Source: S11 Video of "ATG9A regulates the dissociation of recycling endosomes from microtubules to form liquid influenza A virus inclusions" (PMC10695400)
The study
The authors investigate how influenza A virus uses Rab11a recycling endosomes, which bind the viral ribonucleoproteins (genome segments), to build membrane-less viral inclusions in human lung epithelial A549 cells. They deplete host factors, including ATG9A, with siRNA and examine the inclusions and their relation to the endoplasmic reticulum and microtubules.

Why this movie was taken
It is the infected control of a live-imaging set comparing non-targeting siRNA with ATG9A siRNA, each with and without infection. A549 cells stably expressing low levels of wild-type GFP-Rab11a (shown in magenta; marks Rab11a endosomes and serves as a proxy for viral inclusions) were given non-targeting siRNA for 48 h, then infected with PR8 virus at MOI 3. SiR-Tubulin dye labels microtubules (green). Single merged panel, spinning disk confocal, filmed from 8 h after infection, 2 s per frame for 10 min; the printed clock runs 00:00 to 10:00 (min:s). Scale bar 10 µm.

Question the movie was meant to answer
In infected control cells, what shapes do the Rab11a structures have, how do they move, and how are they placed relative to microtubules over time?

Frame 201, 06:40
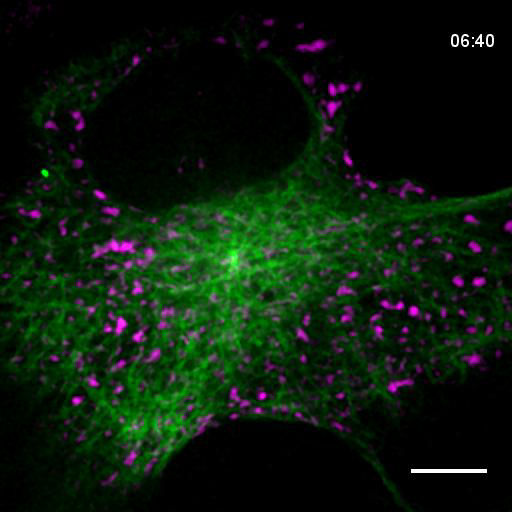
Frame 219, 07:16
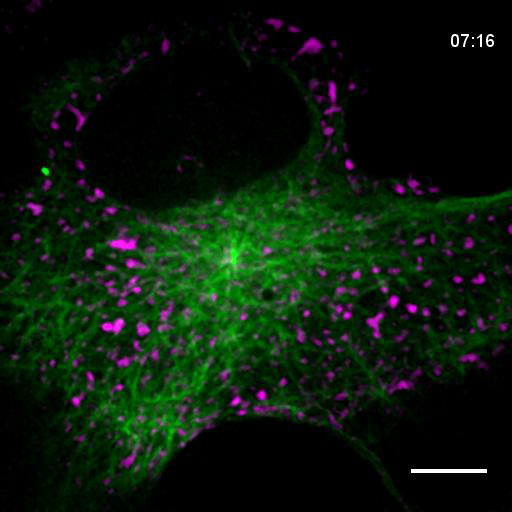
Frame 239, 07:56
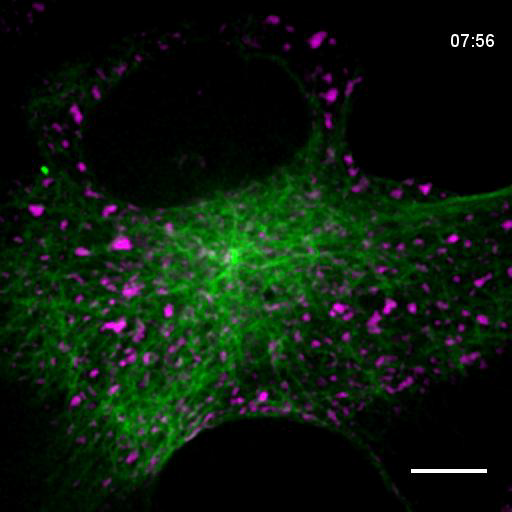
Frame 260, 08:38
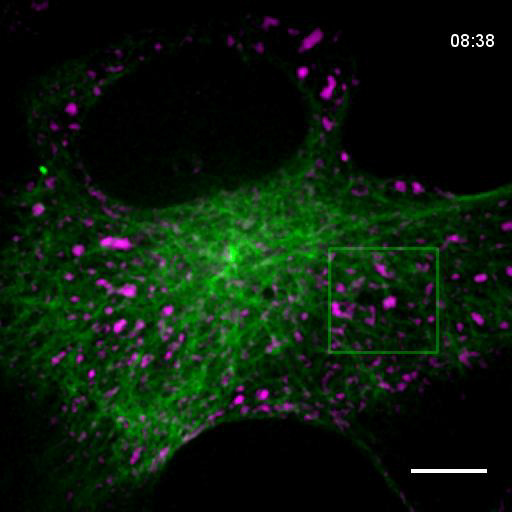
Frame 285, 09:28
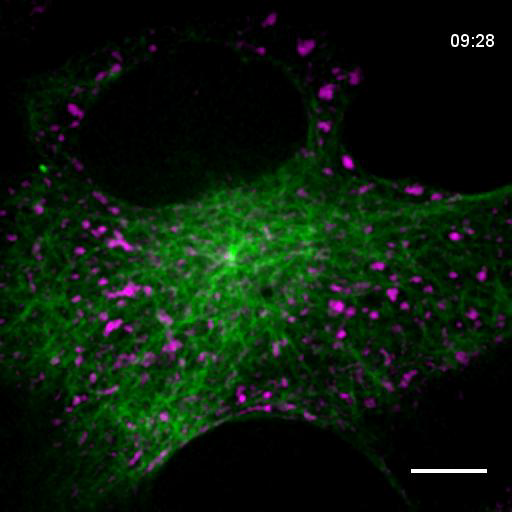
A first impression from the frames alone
A large third body assembles from scattered puncta as the upper body beside it becomes smaller. Frames: at 06:16 this gap holds a loose ring of small Rab11a puncta, and at 07:24-07:42 it holds stacked short strands. A body is present by 07:56, is elongated and tailed at 08:38, and is a bar of about 4 µm by 09:42, among the largest in the region. Over 08:38-10:00 the upper body goes from a thick rod to a small compact form. The notes report single steps, but the whole sequence looks like sustained local growth, which qualifies the summary's statement that no followed body grows steadily. Inference: either inclusions nucleate by local capture of vesicles, or membrane passes from the upper body to its neighbour. Direct transfer was not seen.

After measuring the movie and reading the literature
Small Rab11a spots gather into a large body
In one flu-infected cell, scattered Rab11a spots gather over about four minutes into one large body between two others, most simply by local merging and capture; passage of material from the shrinking neighbour is not shown.

The movie shows Rab11a endosomes, a stand-in for influenza inclusions, in one infected control cell. The first reader saw a third large body assemble between two others while the upper one shrank. No depth stack or photoactivation exists for this cell, so where the material came from cannot be proven.

The assembly is seen. From 06:16 the gap holds small puncta and strands; between frames 228 and 239 neighbouring pieces converge into one body, and a strand on its left joins later. The largest object there rises from 11k units, 23rd in the field, to 58k, first or second from frame 247. The rise holds at three thresholds and is the top local gain among 4,418 sites. Whole-field signal falls 7% and sharpness is flat. Against a purely local gathering, the wider area also gains 30% and nearby small puncta become more numerous, so some signal came from farther away or another depth. Growth is in steps with setbacks.

The upper body does shrink, but its link to the new body is weak. The new body had reached 46-52k while the upper was still 50-61k. Levels are anticorrelated (-0.64, just outside a random-pair null), but short-term changes are not (-0.03), and the lower body gives nearly the same correlation. No bridge appears after frame 212 at a moderate threshold. Late on, a piece of the upper body leaves up-left, covering part of the loss. Small carriers remain possible: signal between the bodies falls as the new one rises, though the strand there appears to fade in place.

The event is part of two-way traffic. In this cell 12 dim sites became bright and 15 did the reverse, so the cell shows no bias towards growth. Gathering was rarer in the single ATG9A-depleted and mock cells (1, 1 and 4 sites), but not absent, and by raw gain one mock site exceeds this cell; nothing is claimed about infection. In the other infected movie a boxed body also forms from pieces.

The paper says fusion and fission form inclusions; in the passages and figures opened (1, 6, S6, S7) it does not follow this body. Alenquer 2019 already describes inclusions gaining material from several places, with small material flowing in and out; Bhagwat 2020 describes Rab11A foci merging into stalled ones. What is left is a mass curve for one slow assembly. A refilled, anchored site is possible, since the gap held a strand at the start, but unlikely on this evidence. Ordinary inclusion exchange is the best reading.

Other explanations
1. Transfer from the upper body through small carriers, about 10%. The needed test (photoactivation) cannot be run. For: levels anticorrelate over 181-301 (r = -0.64; 4.7% of 3,503 random pairs at least as negative) and over 256-301 (r = -0.82; 2.4%, nine blocks), on a pair picked after the fact. The band between them drops from 42k (211-220) to 17.5k (241-250) as the new body rises. Against: 10 s changes are uncorrelated (r = -0.03; 34th percentile), and the lower body gives a similar level correlation, -0.62. Connection at threshold 35 occurs in 7 of 121 frames, none after 212; at threshold 25 in 24 of 121, including 240 and 301. The strand in the band fades in place at 237-241. Late on, the left piece of the upper body splits off and moves up-left: its box gains about 6.7k while the upper box loses about 17k, so the rest is unaccounted for.

2. The body rose into focus, about 12% as the main cause. Cannot be excluded without z-stacks. For: net local gain; more small puncta nearby. Against: visible in-plane convergence, flat whole-field sharpness, local puncta peaks back to the starting level at the end (74 versus 75).

3. Chance crowding without joining, about 3%. Against: the body persists from about frame 236 to 301 and deforms as one.

4. Display scaling, bleaching or repeated frames: not supported.

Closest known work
Nearest: PMC6456594 (Alenquer 2019; opened, passages). Same: live inclusions show many fusion events over short or long distances; some acquire material from several compartments whose origin is hard to track; constant flux of small material in and out. Differs: PA-GFP or GFP-NP marker, 10-16 h, no per-body mass curve in the passages read.
PMC10154025 (Etibor 2023; opened, passages): fusion and fission with Rab11a overexpressed, and fusion times; no multi-minute build-up in the passages read.
PMC6946661 (Bhagwat 2020; opened, passages): Rab11A foci merge into or split from stalled foci, and infection raises arrest; no body growth in the passages read.
PMC10088059 and PMC10607852: search listing only, not opened.
Left as new: only a mass curve of one slow assembly with its neighbours, and the gathering/dispersal counts.

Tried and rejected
Sustained net growth as a special behaviour: not supported, since time-reversed detection finds as many dispersals (12 gather, 15 disperse).
Direct bridge: none at threshold 35 after frame 212.
Lagged transfer: cross-correlations of changes lie between -0.31 and 0.06 at 181-301; the late window has too few points.
Infection specificity: first detector, normalised to the movie median, gave 29/4/0/1 events (S11/S12/S13/S14) but favours sparse images; rank-matched it gave 12/1/1/4. At 10 px, 60/99 it was only 3/0/0/2. By raw gain S14 (22.8k) exceeds S11 (20.3k). So no claim is made.
Tubulin under the core falls from 58 to 49 while the surround stays 62-64; not pursued.
A check returned no output and was rerun as a check.

